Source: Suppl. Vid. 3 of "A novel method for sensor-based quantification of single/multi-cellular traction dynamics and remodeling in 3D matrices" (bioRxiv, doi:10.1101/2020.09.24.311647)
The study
The authors build a microfabricated silicone (PDMS) force sensor that holds a tiny self-assembled tissue of rat-tail collagen I and cells between two grips. One grip is on a soft sensing spring, the other on a much stiffer support. Force along the spring axis is calculated from displacement of the soft spring, read at gauges away from the tissue.

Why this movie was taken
It is one of the single-cell recordings. The tissue contains one CAF05 cell, a human colorectal cancer-associated fibroblast, untreated, in 2 mg/ml collagen at 37 °C. Imaging is transmitted light (phase contrast), with no fluorescent marker; the grey textured material between the grips is the collagen tissue. Single panel: label "Fixed grip" on the left, "Sensing grip" on the right. One image every 5 min; the printed clock (hours:minutes) runs from 02:00 to 18:30. Scale bar 50 µm.

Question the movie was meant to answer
How do the shape and position of a single fibroblast in 3D collagen change over many hours, and does the sensing grip move, and if so when and in which direction?

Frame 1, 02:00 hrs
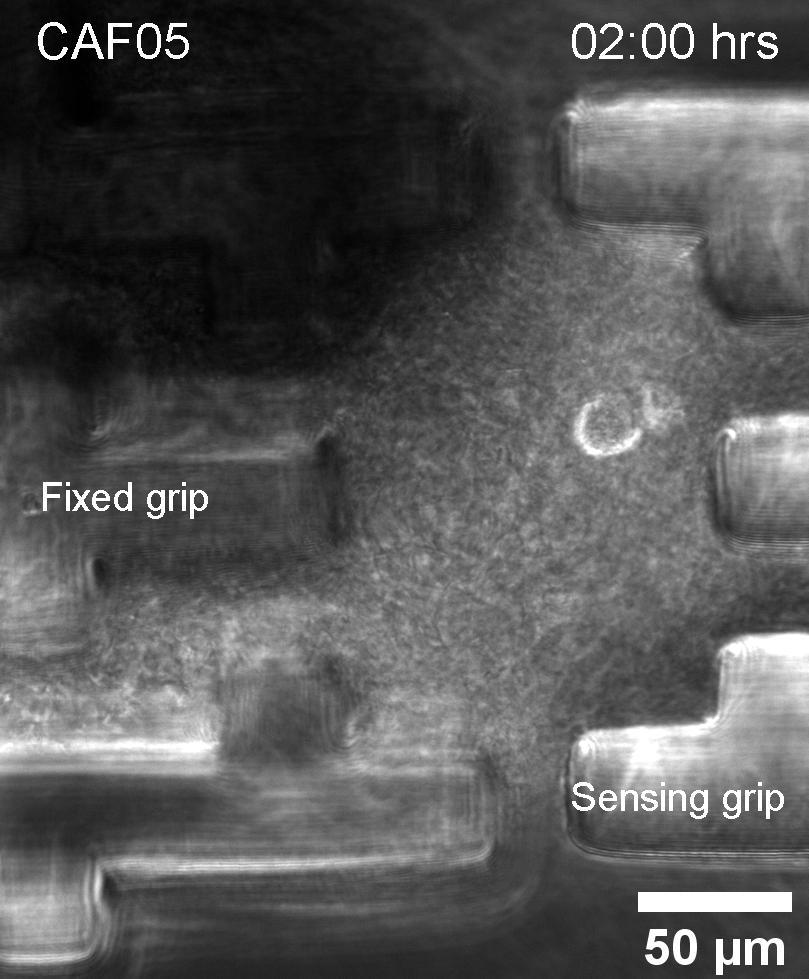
A single human colorectal cancer-associated fibroblast sits in a small collagen I tissue that bridges two silicone grips, one nearly rigid and one on a soft spring. Fibroblasts normally grip collagen fibrils through integrins, extend actin- and microtubule-supported protrusions, and pull with actomyosin. The fibrils carry that pull through the network, so a sustained contraction should draw the sensing grip toward the fixed one, and relaxation should let it spring back. The experiment asks whether one cell can do this, and how its pulling relates to changes in its shape and position.

At 2 h the fibroblast is still rounded, about 20 µm across with a bright phase rim, and lies much closer to the sensing grip than to the fixed grip. It has not elongated. A small granular patch at its margin on the sensing-grip side could be an early protrusion or blebs, though attached debris is also possible. The surrounding collagen is a fine meshwork with no obvious fibre tracts converging on the cell, which suggests that it has done little large-scale remodelling so far. This rounded state is probably carried over from detachment and embedding, before mature adhesions form. One frame cannot show force, so the grip's present position serves only as the reference.

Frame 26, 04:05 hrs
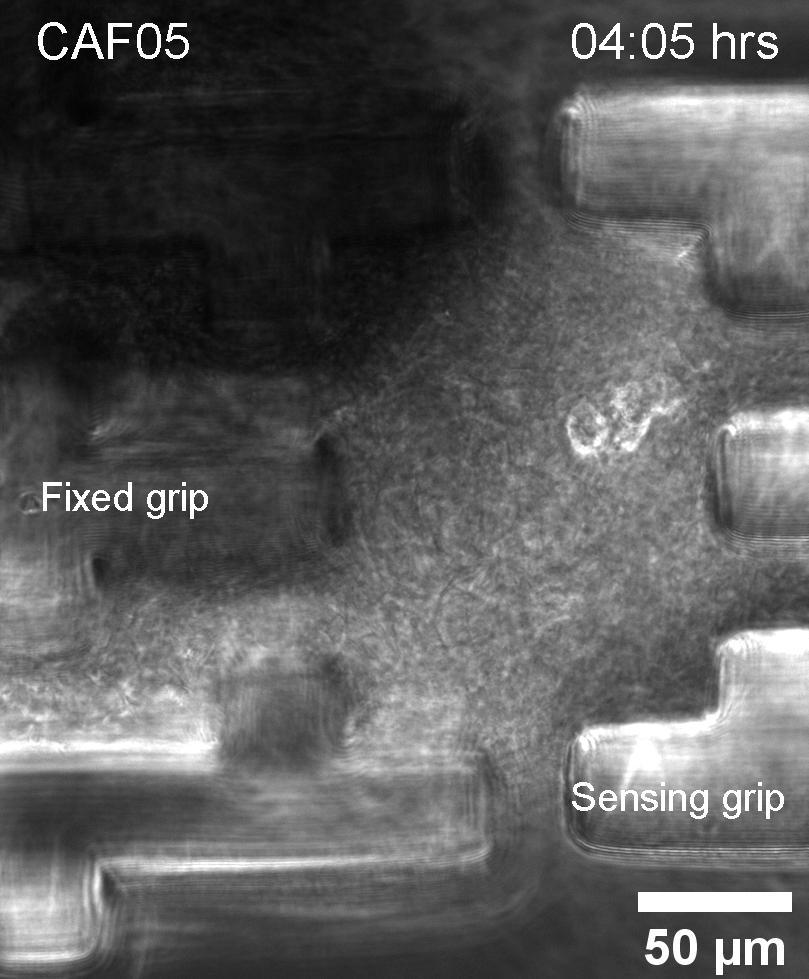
The fibroblast is starting to reshape on the side facing the sensing grip, but it does not yet reach further. For most of the interval its body stays round while the granular patch on that side swells, shrinks and looks separate around 3:00–3:10 before rejoining. The patch keeps its place in the collagen throughout, which suggests an active, bleb-like or ruffling protrusion held at one site more than loose debris.

The larger change is sudden. At 3:55 the body is still one rounded outline; by 4:00 a deep cleft divides it into two rounded lobes, and at 4:05 irregular lobes fill the region up to the patch. The outline including the patch lengthens only from about 36 to 41 µm, so cytoplasm is being redistributed more than the cell is extending. Probably cortical actomyosin has constricted the body and squeezed cytoplasm toward the patch. An attempted division, or early fragmentation of a dying cell, could look similar, so what becomes of the cleft must decide.

The sensing grip shows no clear displacement along the force axis, and no fibre tracts have formed, so this reshaping precedes any pull visible here.

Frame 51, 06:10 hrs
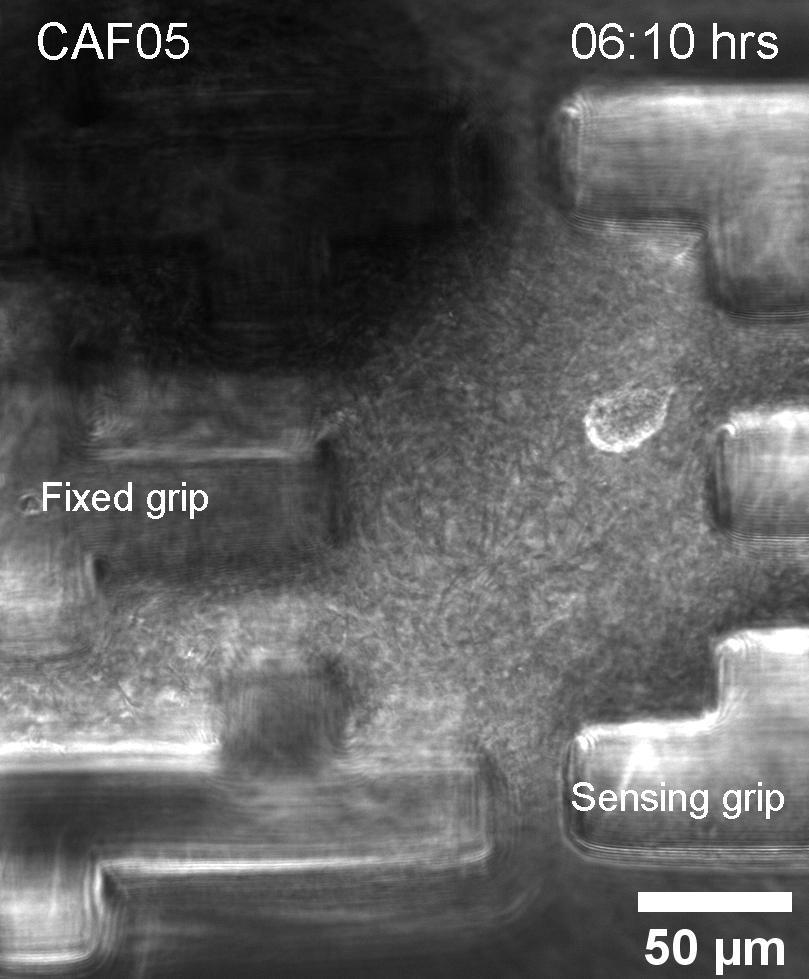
The fibroblast reverses its first reshaping, rounds up, and then repolarises along the same general direction. The cleft through its body closes by about 4:30 and one continuous outline remains, so it neither divided nor fragmented. At 5:10 the cell is nearly round, with a small patch lying apart from it toward the sensing grip. By 5:30 the cell is at its most compact and the patch has faded. It then enlarges in outline and by 6:10 is a smooth teardrop about 30–35 µm long, tapering toward the sensing grip.

Probably weak integrin attachments at the patch gave way under cortical contraction, and the cell then rebuilt a more coherent protrusion, perhaps along the same fibrils. Its rear edge lies about 5 µm nearer the sensing grip, which could be shape change as much as migration.

The sensing grip shows no clear shift and no fibre tracts converge on the cell, so any pull remains too small or too brief to see here.

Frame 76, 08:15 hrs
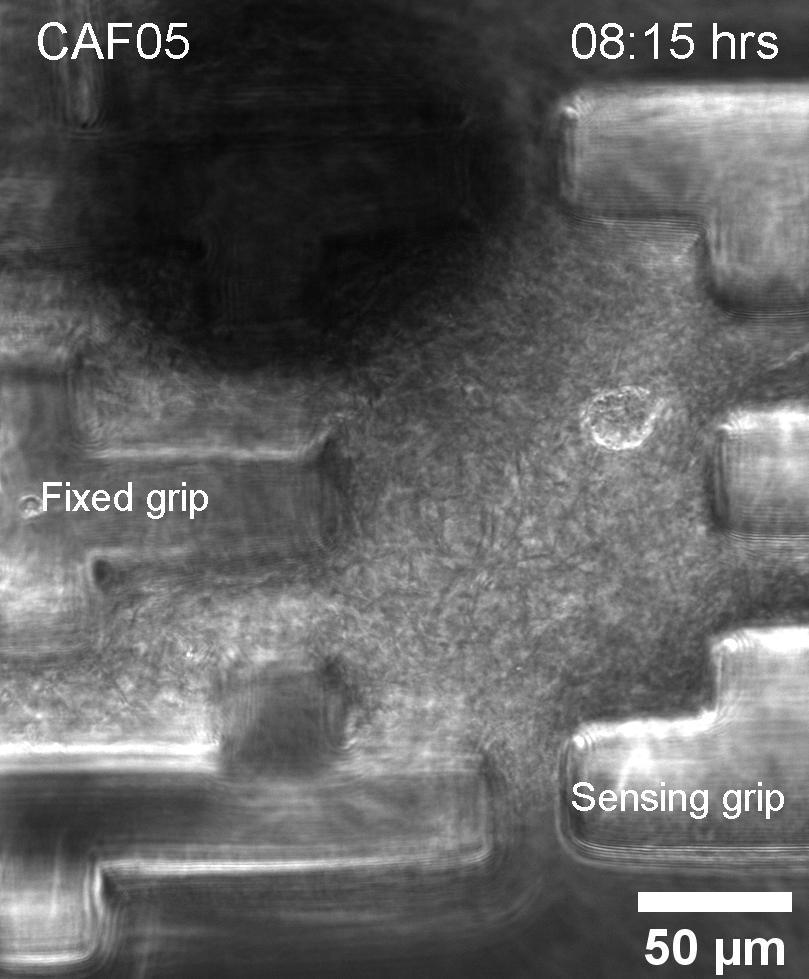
The fibroblast is still alternating between protruding and rounding up, without establishing a lasting polarity. It withdraws the teardrop tip by 6:30, stays broad and blunt at 6:50, and is nearly round by 7:10. By 7:35 it has stretched toward the sensing grip again, only to round up by 7:55. At 8:15 the body is about 23 µm across, with small irregular lobes on the sensing-grip side.

Repeated extension on the same side suggests a persistent bias, perhaps from local fibrils or a retained internal polarity. Collapse within about 20 min suggests that actomyosin tension outcompetes young, weak integrin adhesions, though blebbing that needs little adhesion would fit too. This vigorous cycling argues further against early death.

The rear edge has hardly moved since 6:10, so the cell is changing shape rather than migrating. The sensing grip has crept about 0.8 µm toward the fixed grip, roughly half of it between about 6:50 and 7:00, when the cell compacts, while the fixed grip stays put. This may be a first weak pull, but the shift does not come and go with the cell's later extensions, so slow gel or spring settling is as likely. No fibre tracts form; the brightening near the fixed grip is a receding shadow, not collagen remodelling.

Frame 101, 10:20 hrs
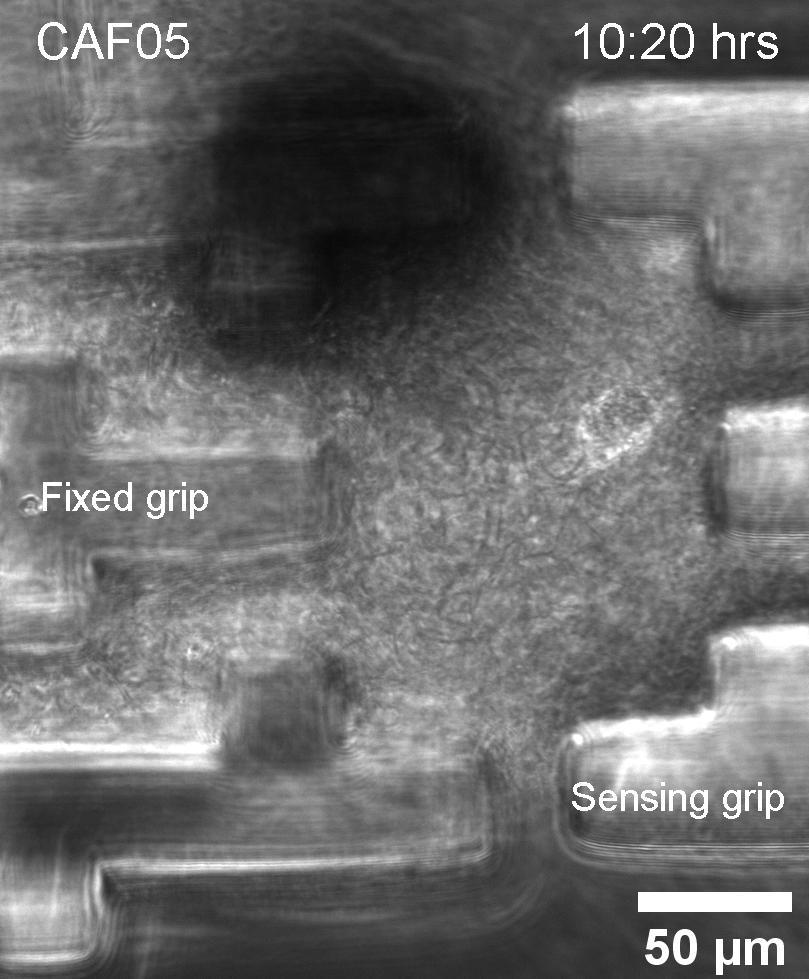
The fibroblast now seems to shift from cycling on one side to spreading at its opposite end. It first repeats the familiar reach toward the sensing grip, stretching by 8:35 and becoming irregular and drawn out on that side through 9:20. By 9:40 it is more compact, and by 10:00 it has lengthened obliquely, with a new taper on the side away from the sensing grip. That shape persists at 10:20, when the body is about 35 µm long.

The bright rim has largely given way to a granular, less sharply bounded outline. This probably reflects flattening as the cell engages surrounding fibrils, although a small focus change could contribute. A few fine curved lines run from the new taper into the collagen between about 10:00 and 10:20; they could be thin cell processes or fibrils being drawn in. Holding the new end for about 20 min hints at firmer integrin anchorage, but earlier extensions also failed, so durability is unproven.

The reversal weakens the idea of a fixed polarity toward the sensing grip. The cell's centre has barely moved. The sensing grip creeps at most another half micrometre toward the fixed grip, close to the limit of detection, and no broad fibre tracts form, so spreading has not yet produced a distinct tissue-scale pull.

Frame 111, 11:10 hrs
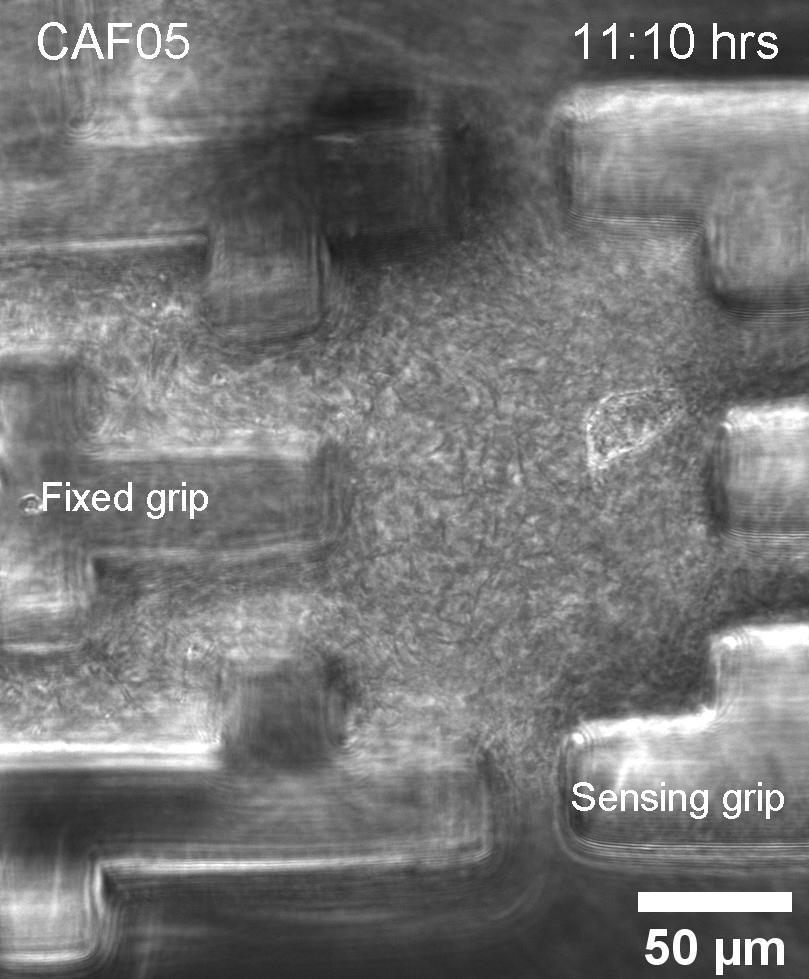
The fibroblast loses the oblique extension it held at 10:20, then rebuilds a two-ended shape that looks better anchored. It is nearly round by 10:30–10:35, so the apparent firm hold was temporary. From 10:45 it lengthens again, and by 10:55 it is angular, with one tip toward the sensing grip and another on the opposite side. That form lasts through 11:10, when the tips are about 40 µm apart.

A nearly straight margin now spans the two tips, while the other side stays curved. Cells held at separate adhesion sites often form such taut edges, where contractile actin runs between the anchors. Integrin-based anchorage at both ends is therefore probable here, although a stiff local fibril guiding the edge could look similar.

Opposing pulls from the two tips would largely balance within the nearby collagen. The sensing grip shows no clear shift, and no fibre tracts are evident, so the cell's new tension has not become a visible tissue-scale pull.

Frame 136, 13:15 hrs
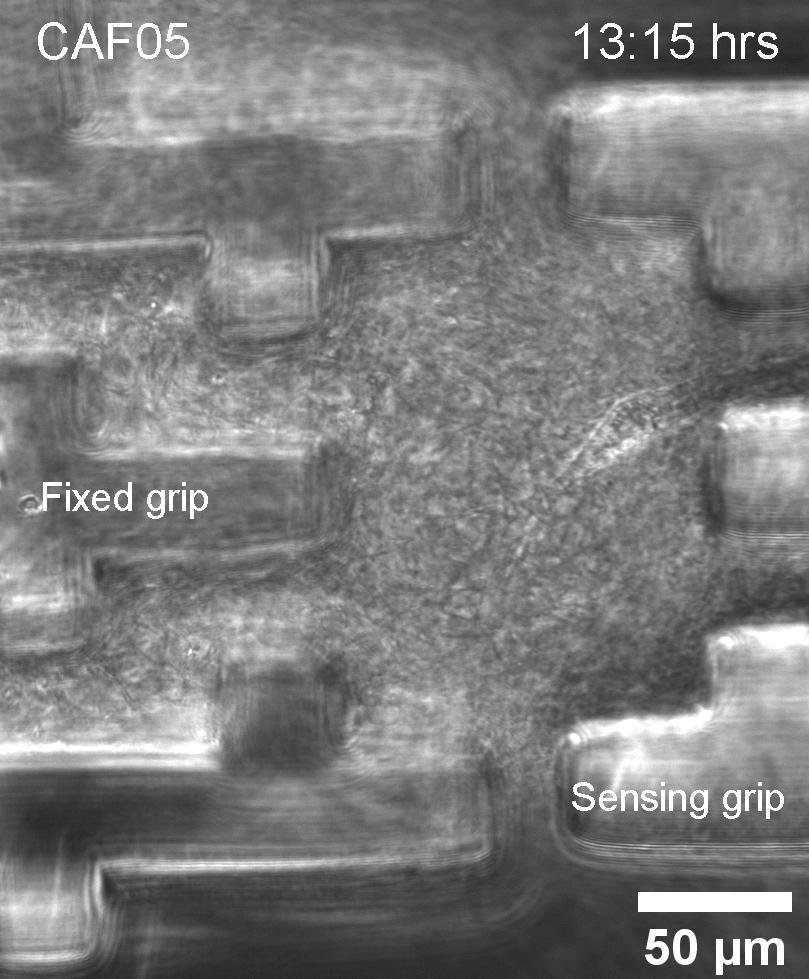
The fibroblast again loses its two-ended form, then becomes a spindle, the most elongated shape so far. By 11:30 its body is nearly round, so the anchorage I inferred at 11:10 was not durable. A narrow process toward the sensing grip persists through 11:50, however. The body turns angular by 12:10 and is a slender oblique spindle by 12:35, a form it keeps through 13:15, with tips about 50 µm apart.

Keeping this axis for some 40 min suggests that integrin adhesions at both ends now resist cortical tension better, probably with microtubules and aligned actin bundles supporting the shape.

A linear feature continues from the tip into the gap between the sensing-grip prongs. It could be a long process or collagen drawn taut, but the tissue margin there could look similar. The sensing-grip prongs move together by a little under 1 µm toward the fixed grip while the fixed grip barely moves. The position flickers by about half a micrometre from one image to the next, so the net shift is real but small. It fits a weak pull transmitted by the new spindle, although it continues a slow creep that began before the spindle formed, so gel settling is not excluded.

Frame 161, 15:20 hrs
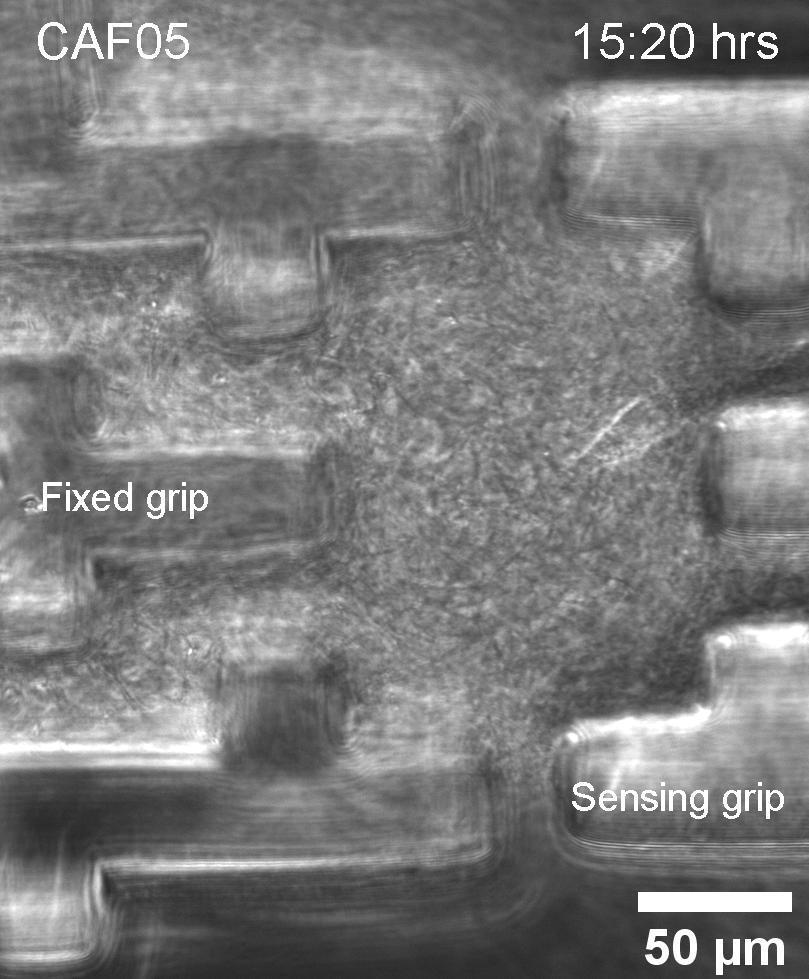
The fibroblast now keeps its spindle polarity: it stays elongated on the same oblique axis throughout these two hours and does not round up, whereas earlier extensions collapsed within minutes to tens of minutes. Its ends still remodel. The far end looks ragged at 13:55 and thins to a tail by 14:20, and the outline shortens somewhat later. Probably integrin adhesions along the fibrils have matured enough to turn over locally without the whole cell losing hold.

One margin sharpens into a thin line, curved at 14:20 and nearly straight for about 30 µm by 15:20, while the granular interior fades. This fits a flattened cell with a tensed actin-rich edge, though a fibril pulled taut alongside it, or a small focus change, could contribute.

The line in the gap between the sensing-grip prongs varies in visibility and borders a dark region, so a tissue margin remains as likely as a cell process. The sensing grip stays within about half a micrometre of its 13:15 position, keeping the small earlier displacement without adding clearly to it, and the collagen around the cell barely deforms. Stable shape alone therefore does not bring a larger net pull.

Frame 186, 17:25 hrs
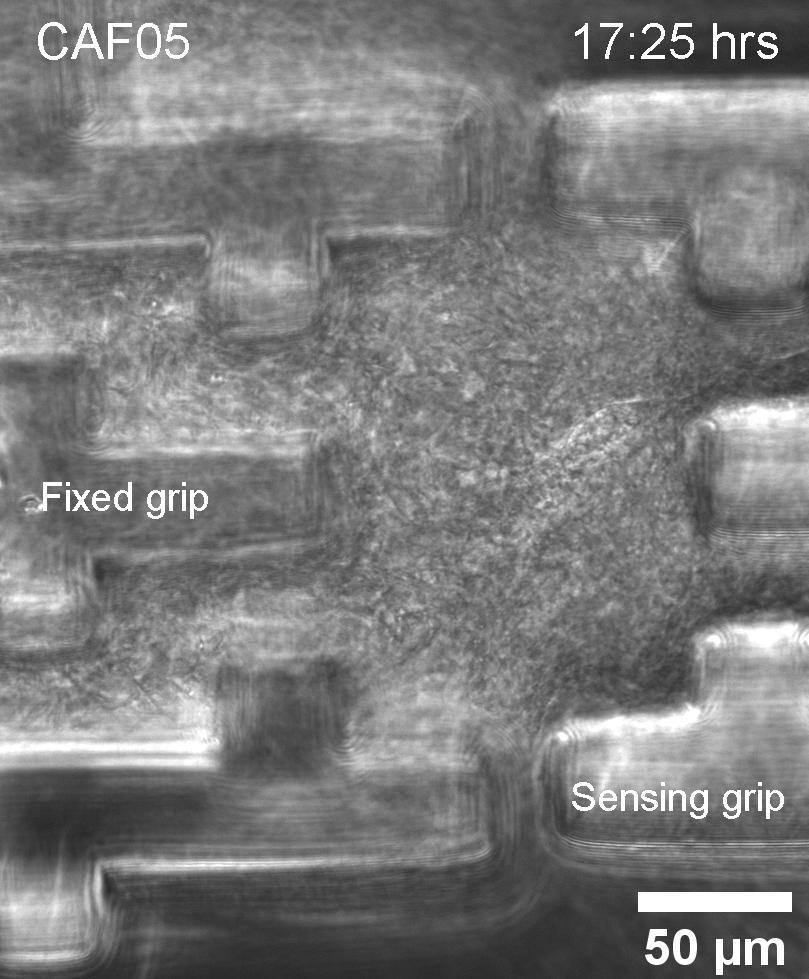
The fibroblast now pulls the tissue in a burst, partly loses its hold, and reloads. From about 16:00 the sensing-grip prongs move together by roughly 3.6 µm toward the fixed grip in only 40 min, after hours of near standstill, while the fixed grip stays put. The surrounding collagen converges on the cell's far end: matrix on the sensing-grip side moves toward the fixed grip, and matrix on the opposite flank moves up to about 5 µm toward the cell. Local convergence of this kind points to the cell as the source and argues against uniform gel shrinkage.

The pull grows as the cell lengthens. Its far end extends into the collagen by 16:00 and by 16:45 it is a spindle of 60–75 µm with a taut edge on its opposite margin. Streaks run beyond the far end, and from about 16:20 a line joins the cell to the near corner of the middle sensing prong, probably aligned fibrils or thin processes. Widely spaced integrin adhesions would let actomyosin load more fibrils.

The taut edge then kinks at 16:50 and breaks up by 16:55, as the grip springs back by about 1 µm. Probably one anchorage slipped. The grip regains most of that by 17:10 and holds to 17:25, while the cell looks broader, shorter and more granular. The net shift is about 3.2 µm.

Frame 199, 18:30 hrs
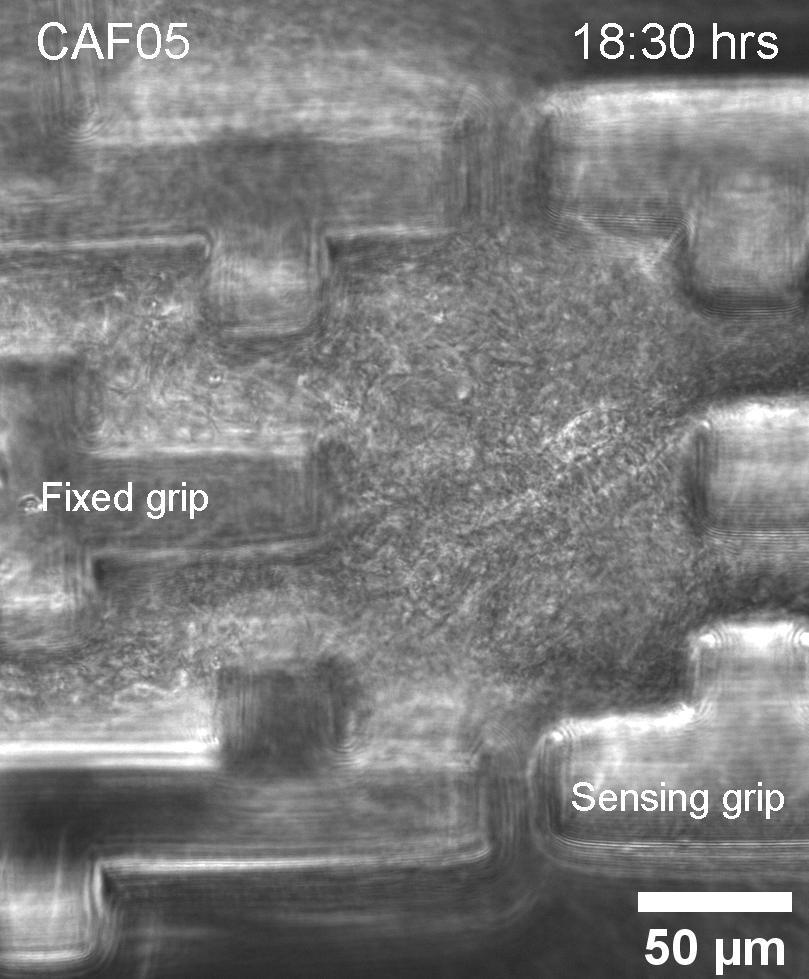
The fibroblast pulls again while reorganising its anchorage. The sensing-grip prongs move together about another 1.6 µm toward the fixed grip, which stays put, for a total near 5 µm since 15:20. The movement comes in steps, about half a micrometre near 17:35 and a little over 1 µm between 18:10 and 18:25. Collagen on both sides again converges during the second step, now on the lower flank of the cell, so this is renewed local contraction rather than passive holding.

The cell keeps its thin tip toward the sensing grip until about 17:50, then loses it. By 18:00–18:10 a narrow bright strip lies along one margin of a small granular body, and by 18:30 only a granular patch about 25 µm long stands out. Its limits blur into the matrix, so thinning or moving out of focus could contribute.

Beside it, an oblique band of streaks is clear by 18:20, running from near the middle sensing prong past the cell for 80–100 µm. Actomyosin pull has probably aligned and tensed collagen fibrils there, although long cell processes may be included. This strengthens the earlier hint of alignment and offers a path for force to reach the grip. Convergence toward the cell makes gel shrinkage an unlikely sole cause, but no inhibitor or cell-free tissue is shown here.

